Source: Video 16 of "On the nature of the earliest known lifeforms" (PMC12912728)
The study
The authors turned a Gram-positive bacterium, Exiguobacterium strain-Molly, into wall-less protoplasts (called EM-P). They grew them in half-strength tryptic soy broth with 7% (w/v) Dead Sea Salt at 30 °C, conditions meant to resemble salty coastal waters of the early Earth. They followed how the cells look and reproduce, and compared their shapes with Archaean microfossils.

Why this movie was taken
It is one of a set of movies of live EM-P cultures, and shows what the authors call daughter cells. It is a single panel in grey transmitted light that looks like phase contrast, although the caption does not name the method. No fluorescent marker is visible. The culture age, frame interval and total duration are not stated, and no clock is printed; many of the file's frames are repeats. The caption gives the scale bar as 10 mm, presumably a misprint for 10 µm.

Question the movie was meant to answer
How do the EM-P daughter cells behave over time, in position and in shape?

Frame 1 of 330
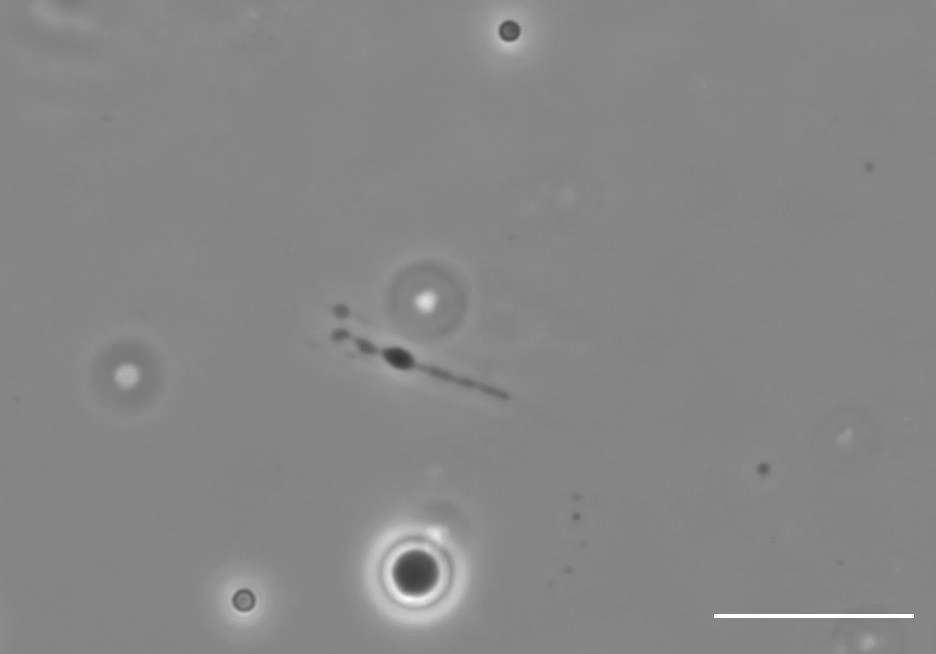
An EM-P protoplast has no peptidoglycan wall, so its shape depends on membrane area, enclosed volume, osmotic balance in the salty medium and outside forces. A wall and an FtsZ-guided septum normally set a bacterium's shape and division site. EM-P itself is known to extend hollow membrane filaments in late growth, fill them with cytoplasm from the parent, bead them into a string of daughters and then break the string up (PMC10963365). A narrow fluid membrane tube tends to pearl, because bulges joined by thin necks can lower its bending and tension energy. The movie asks whether daughters formed this way hold their place and shape.

Here the central filament, about 10 µm long if the bar is 10 µm, already looks partly pearled. Cytoplasm, which darkens the cell in phase contrast, is concentrated in one swelling of roughly 1.5 by 0.9 µm. A thin, faintly beaded thread runs from one side, and two smaller beads sit on the other. Another bead lies beside the end, and whether it is still tethered cannot be resolved. These are probably the daughters, still linked by necks, though one frame cannot show whether they are separating. Round cells nearby have the compact form expected without a wall; several lie out of focus, so their apparent sizes and brightness are unreliable. The tiny specks could be small daughters or debris.

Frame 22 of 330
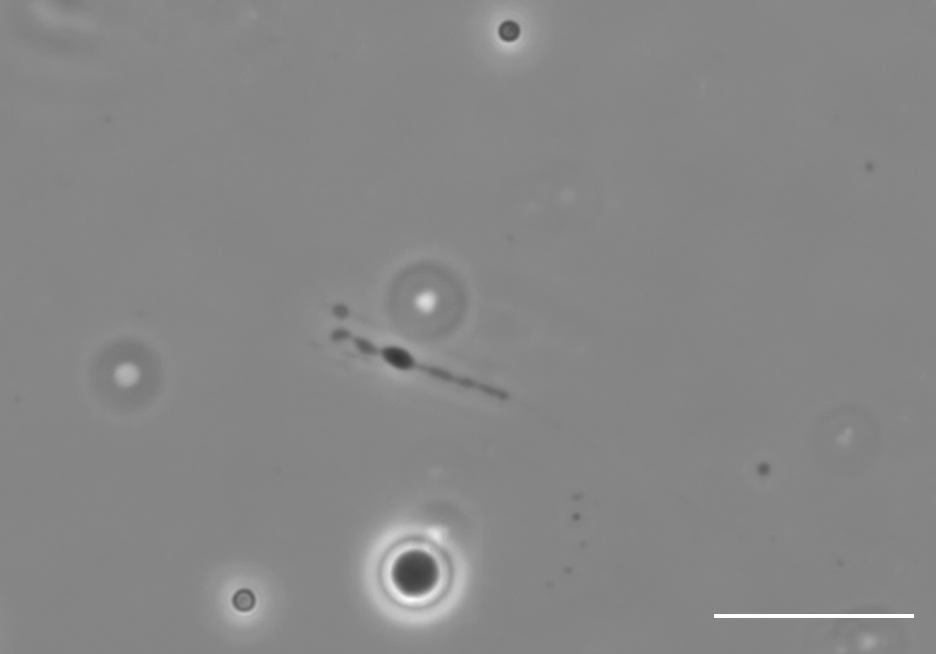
The pearled filament keeps its arrangement over this interval: the dark swelling, the beads on one side, the beaded thread on the other and the separate bead beside the end hold their spacing, and no neck visibly closes or opens. The neighbouring in-focus round protoplasts and tiny specks also stay put.

Some real time does pass. Each image is repeated for four or five frames, but the fresh images differ: the out-of-focus protoplast off to the beaded side shifts by about 0.05 µm, several times more than the specks do. In another movie of these cultures with a similar pattern of repeats, loose small bodies wander by about 0.3 µm from one fresh image to the next. Specks this small should therefore have scattered visibly if they were free, provided the images were taken at a similar rate. The specks and the filament are more likely held, probably by sticking to the glass. Adhesion could also keep the thread stretched and slow its beads from rounding up or merging, so the lone bead's stillness does not show that it is tethered. So far, nothing here shows daughters being released, and the interval is too short to call the beaded form stable.

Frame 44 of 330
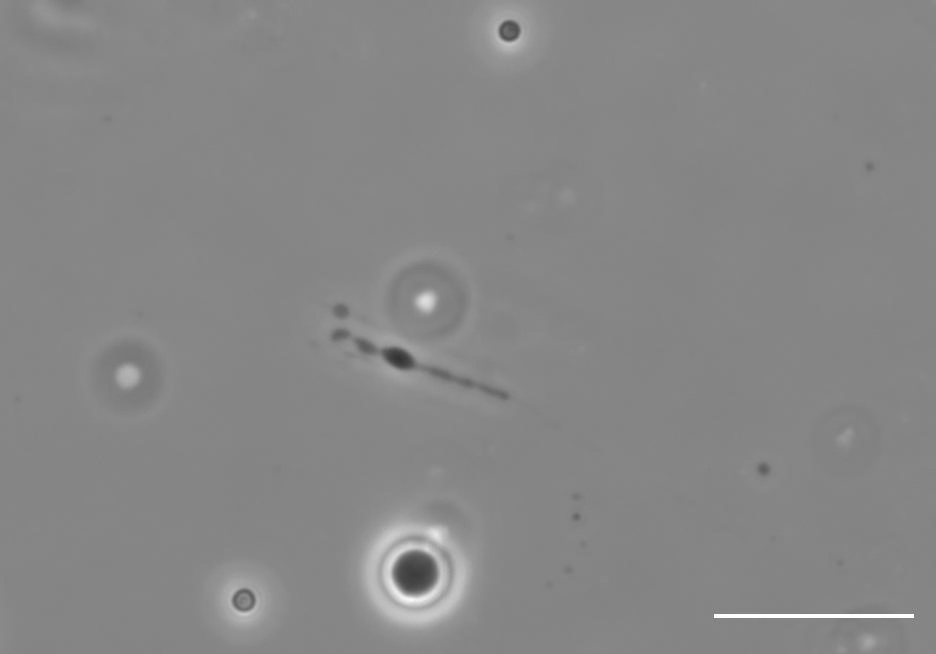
The pearled filament again keeps its form: the dark swelling stays elongated, the two beads and the thread keep their spacing, and the lone bead neither approaches nor leaves the end. No neck visibly narrows, and no daughter is released. The in-focus round protoplasts and the tiny specks also hold their places.

A stretched, unsupported fluid membrane would be expected to round up unless something opposed it. The persistently oval swelling therefore fits a filament pinned along the glass or held under tension by its thread, although a short real interval would also leave it oval. The out-of-focus protoplast off to the beaded side shifts by just under 0.1 µm toward the filament and to one side, whereas the protoplast lying directly beside the filament, also out of focus, stays within about 0.01 µm. Blur alone therefore does not explain the shift, which looks like small thermal jitter of a cell held more loosely than its neighbours. Whether the beads share cytoplasm through open necks remains unresolved.

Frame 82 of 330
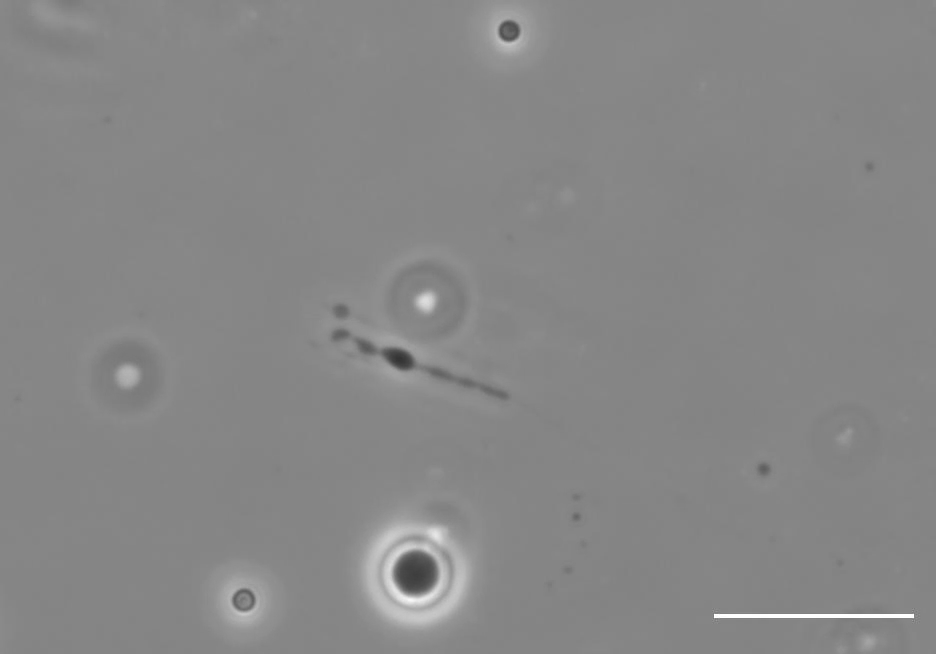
The pearled filament again shows no division, release or rounding: the swelling, beads and thread keep their spacing. The out-of-focus protoplast off to the beaded side jitters about one place and gains no lasting offset, as a loosely tethered cell would.

Stillness at several focal depths bears on what holds the cells. Adhesion to one glass surface could hold the filament and specks, but protoplasts lying well above or below them would need another support, such as the opposite glass or a tether. Such cells are common in these cultures: in another of the movies, several out-of-focus round cells stay fixed while loose small bodies wander between them. Still cells at different depths are therefore compatible with time passing and do not mean that the images are merely repeated.

A faint line persists from the lone bead, running roughly parallel to the filament, and another continues beyond the thread's tip. These could be very thin membrane tethers, which would make the lone bead part of a second strand. Diffraction near the resolution limit could look similar, especially for the line that runs beside the dense filament.

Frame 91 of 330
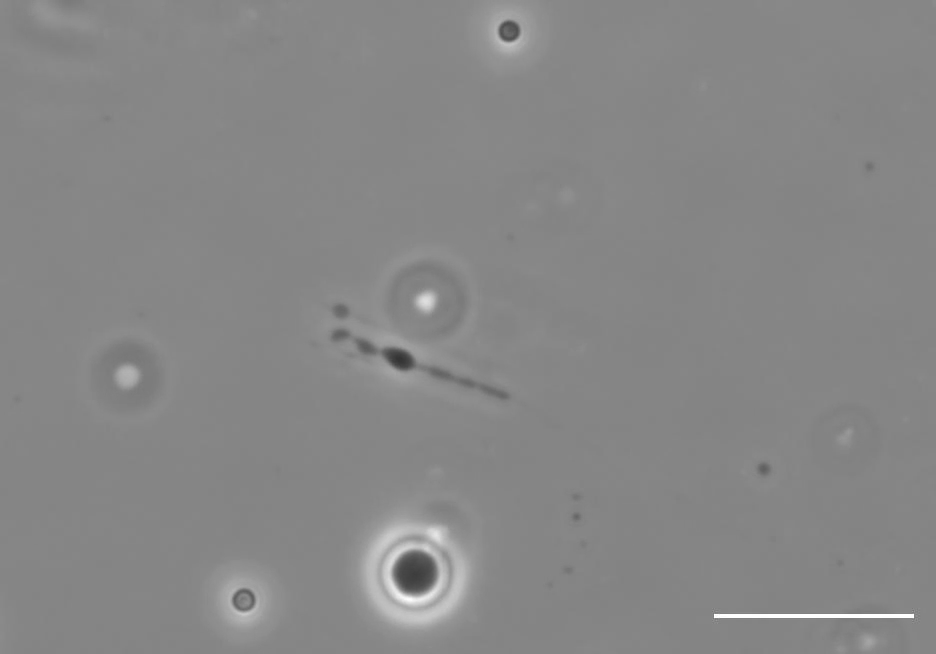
The filament and its presumed daughters do not visibly change: no neck closes, no bead rounds up or merges, and the lone bead keeps its distance from the end. The free-looking specks and the out-of-focus protoplasts are just as still, so this interval adds no evidence for or against adhesion or a stable beaded form.

The swelling and the large round protoplast also stay as dark as before. A wall-less cell whose membrane ruptured would lose cytoplasm and fade in phase contrast, so neither shows signs of lysing here. The cytoplasm also does not visibly shift from the swelling into the beads or thread. That could mean the necks are too narrow for much flow, that pressure is balanced along the filament, or simply that too little real time has passed.

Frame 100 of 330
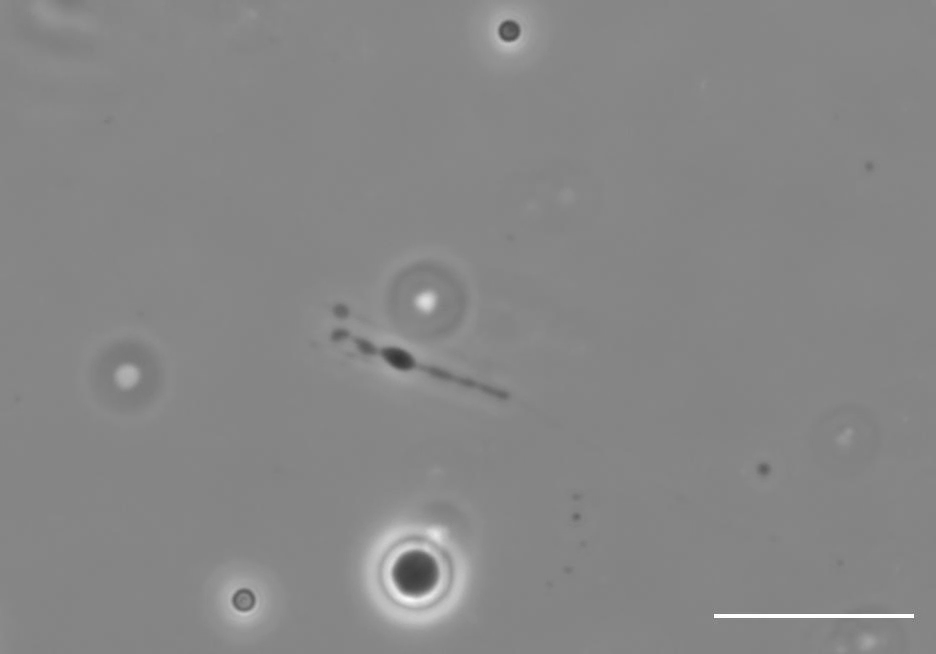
The filament and its presumed daughters keep their arrangement. The two beads and the lone bead keep their sizes and spacing, and the thread remains faintly beaded, with no release or fusion. The swelling stays oval but stretches by about 0.05 µm along the filament toward the paired beads while narrowing very slightly. Its estimated volume does not change, so this is a small change of shape in a flexible membrane and not a transfer of contents.

The unequal beads offer a test of whether the necks are open. In simple pearled membrane tubes under uniform tension, small beads hold higher pressure than large ones and tend to drain into them through open necks. In pearled Listeria L-forms, photobleaching showed that cytoplasm can pass along such strands (PMC5123018). Here the small beads do not shrink and the swelling does not gain volume. That would fit narrow or sealed necks, or adhesion holding each bead's shape, but an interval too short for drainage would look the same.

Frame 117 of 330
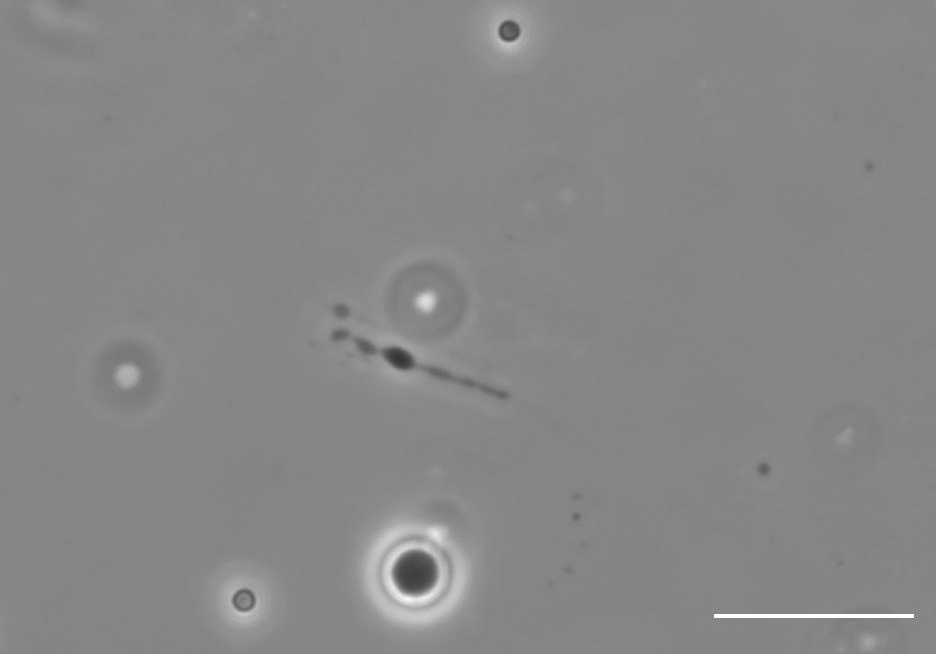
The filament and its presumed daughters keep their arrangement. The beads and thread keep their form, the lone bead keeps its distance, and no daughter is released or fuses. The swelling shortens again by about 0.07 µm and widens slightly, undoing its recent stretch without losing contents.

The out-of-focus protoplasts add a check on vertical movement. Their blur and rings should change if they sank or rose through the medium, yet each keeps the same pattern, so they show no detectable settling. A small bright body at the rim of the large round protoplast also neither grows nor detaches. It could be a bud, or a separate vesicle lying at another depth. Since the swelling and the loosely held protoplast do fluctuate while the specks and the other cells stay fixed, firm holding of most cells is a better explanation than repeated images. It says little about how long the beaded form lasts.

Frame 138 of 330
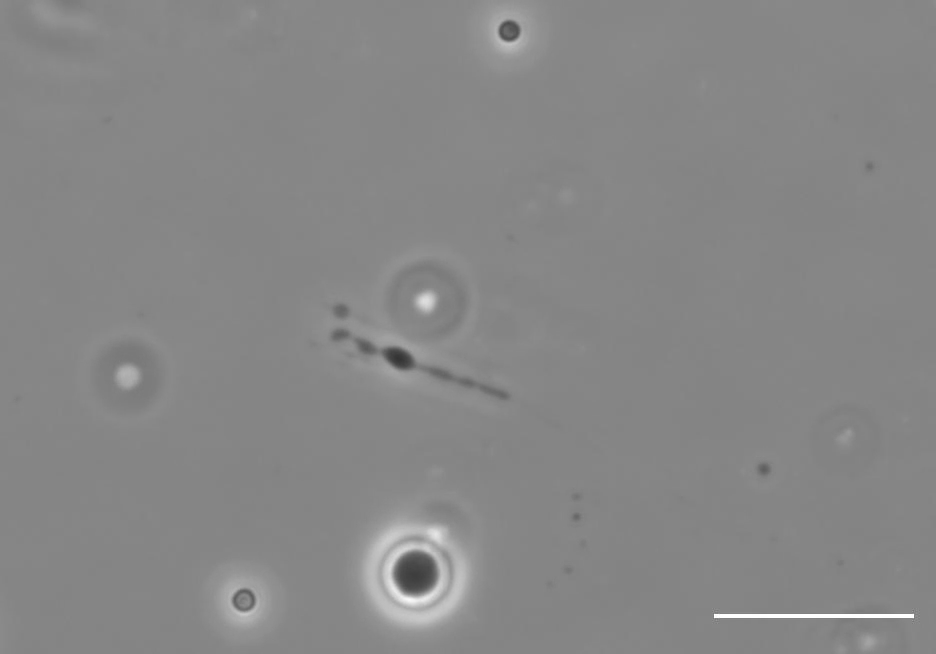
The filament and its presumed daughters again neither divide, fuse nor move apart. The swelling stays oval, the paired beads and the lone bead keep their spacing, and the neighbouring protoplasts and specks hold their places. The thread keeps three separate bulges of unequal length, with no sign that they are merging.

The thread also stays straight, with no sideways bending. A slack, wall-less membrane tube this thin would be expected to undulate thermally in free medium, and the free membrane filaments of EM-P have been described as constantly moving (PMC10963365). Its straightness therefore fits a tube that is taut between attachments or stuck along its length. That would make this a restrained filament, whose stillness need not represent how free strings of daughters behave. The daughters' arrangement is unchanged here, but how long they can keep it remains unknown.

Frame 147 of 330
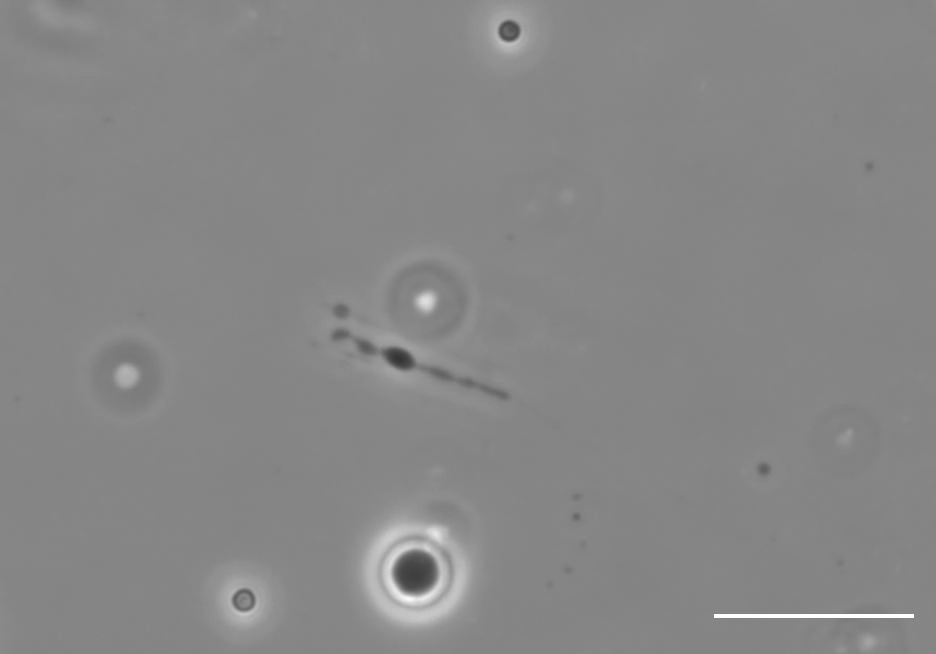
The pearled filament and its presumed daughters again hold their arrangement: the swelling stays oval, the beads keep their spacing, and no neck visibly closes or opens. The faint lines beyond the thread's tip and from the lone bead are still there, so no tether is seen to break.

The out-of-focus protoplast off to the beaded side edges away from the filament by roughly 0.05 µm, while the filament and the large round protoplast shift by no more than about 0.015 µm. This continues its small jitter about one place, and fits a cell held less firmly than the filament, perhaps by a flexible tether. The contrast between this cell and its fixed neighbours slightly favours attachment as the reason the daughters stay still, without showing how long their shape lasts.

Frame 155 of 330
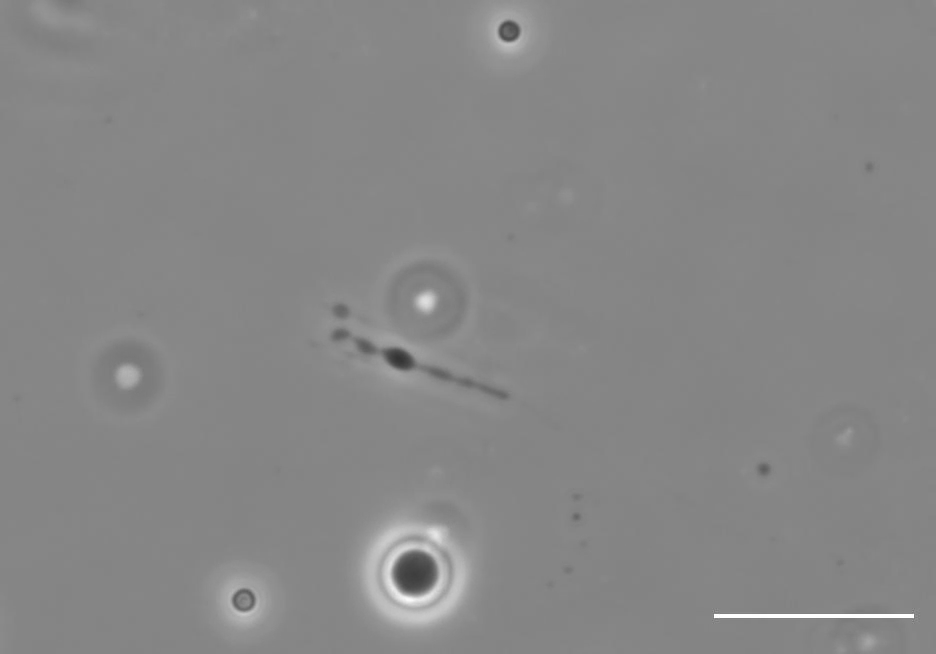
The filament and its presumed daughters still hold together without dividing, fusing or separating: the swelling stays oval, the paired beads and lone bead keep their spacing, and the thread remains straight and beaded.

The out-of-focus protoplast off to the beaded side shifts back toward the filament by about 0.05 µm, roughly undoing its last displacement, while the large round protoplast stays put. The shift is therefore not a drift or a response to flow. It is larger than the scatter of the fixed cells, so it is probably thermal jitter of a loosely held cell. The daughters, by contrast, show no such loose movement, which fits attachment or tension along the filament. Which of these holds them remains unresolved.

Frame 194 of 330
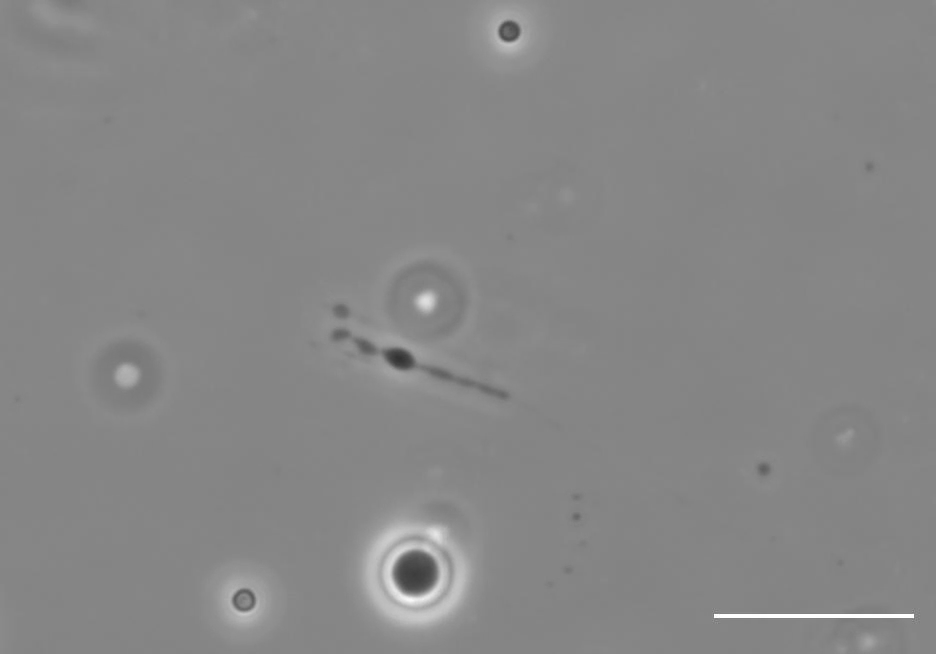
The filament and its presumed daughters neither divide, fuse nor separate over this longer interval. The paired beads and the lone bead keep their spacing, and the thread stays straight and beaded. The swelling is about 0.04 µm shorter and slightly wider, with no change in estimated volume.

A clearer change takes place in the out-of-focus protoplast beyond the thread's tip. The two-lobed bright body at its centre has kept one orientation, but from about frame 168 it turns by roughly 10°. The cell may be swivelling on a loose attachment, or vesicles inside it may be shifting. Either way, the steady turn shows that real time is passing while the daughters stay still. The round protoplasts show no measurable growth: the large protoplast and the two small in-focus ones keep their diameters. That argues against marked osmotic swelling here. It says little about growth, because even an actively growing cell would barely enlarge over seconds.

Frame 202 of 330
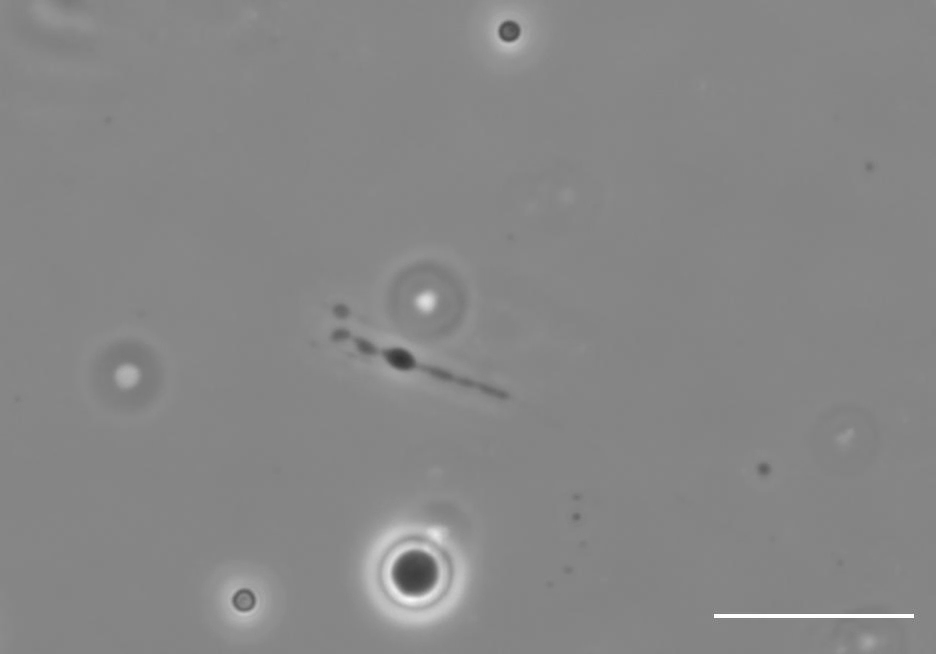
The filament and its presumed daughters again show no division, fusion or separation: the swelling stays oval and the beads keep their spacing. The swelling's centre edges about 0.05 µm toward the thread with no matching gain in the thread, so nothing shows cytoplasm flowing. The faint line beyond the thread's tip looks weaker, but it is too close to background to show a tether retracting or breaking.

The small specks beside the thread's far end keep their loose row, about 4-5 µm long, with the same gaps between them. If they are daughters, the row could be what remains of another beaded filament after its necks broke or became too thin to see, but no breakage is visible and debris could look similar. Free bodies this small would scatter by diffusion within seconds. The specks hold within a few hundredths of a micrometre while a protoplast nearby has been turning, so adhesion or unresolved tethers are the likelier reason for the fixed order. Whether daughters stay together after separating cannot be read from it.

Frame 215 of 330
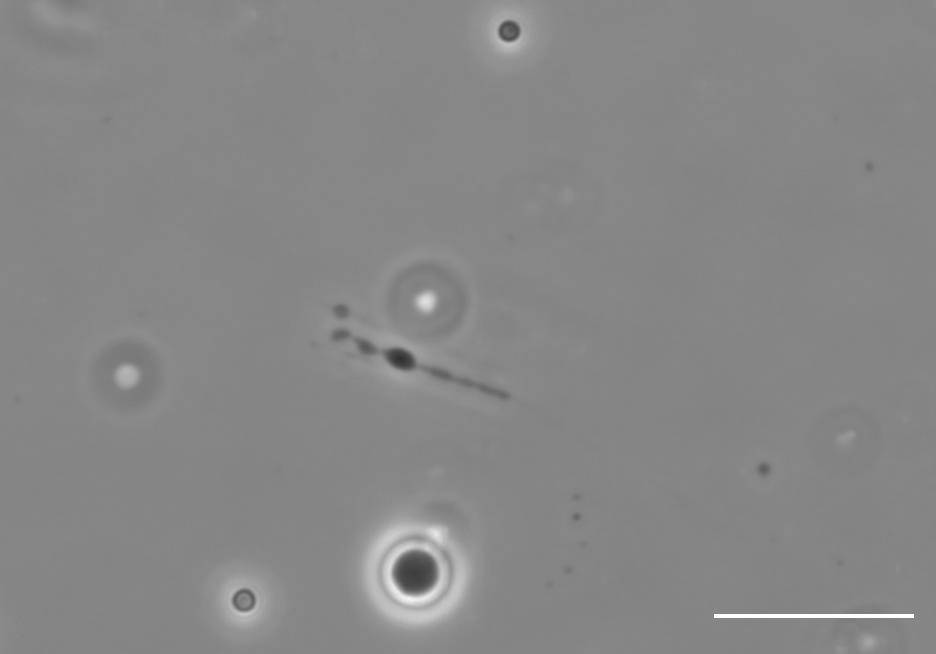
The pearled filament and its presumed daughters keep their arrangement: the swelling stays oval, the paired beads and the lone bead keep their spacing, and no neck closes or opens. The clearest motion is in the out-of-focus protoplast beyond the thread's tip, whose two-lobed bright centre turns by a further 10-15°. The cell is probably swivelling in place, or vesicles inside it are rearranging. The other round protoplasts and the row of specks hold still, so this is not flow or a focus shift of the whole field.

The thread also keeps its length of about 5 µm, and a faint line is still discernible beyond its tip, so the weakening noted last time was contrast noise rather than a tether being lost. If a fluid membrane thread under tension came loose at its far end, it would be expected to shorten and draw its membrane and contents back toward the swelling. The thread does not shorten and the swelling does not gain volume, so no detachment is visible. With time evidently passing, an anchored or stuck far end is the likelier reading.

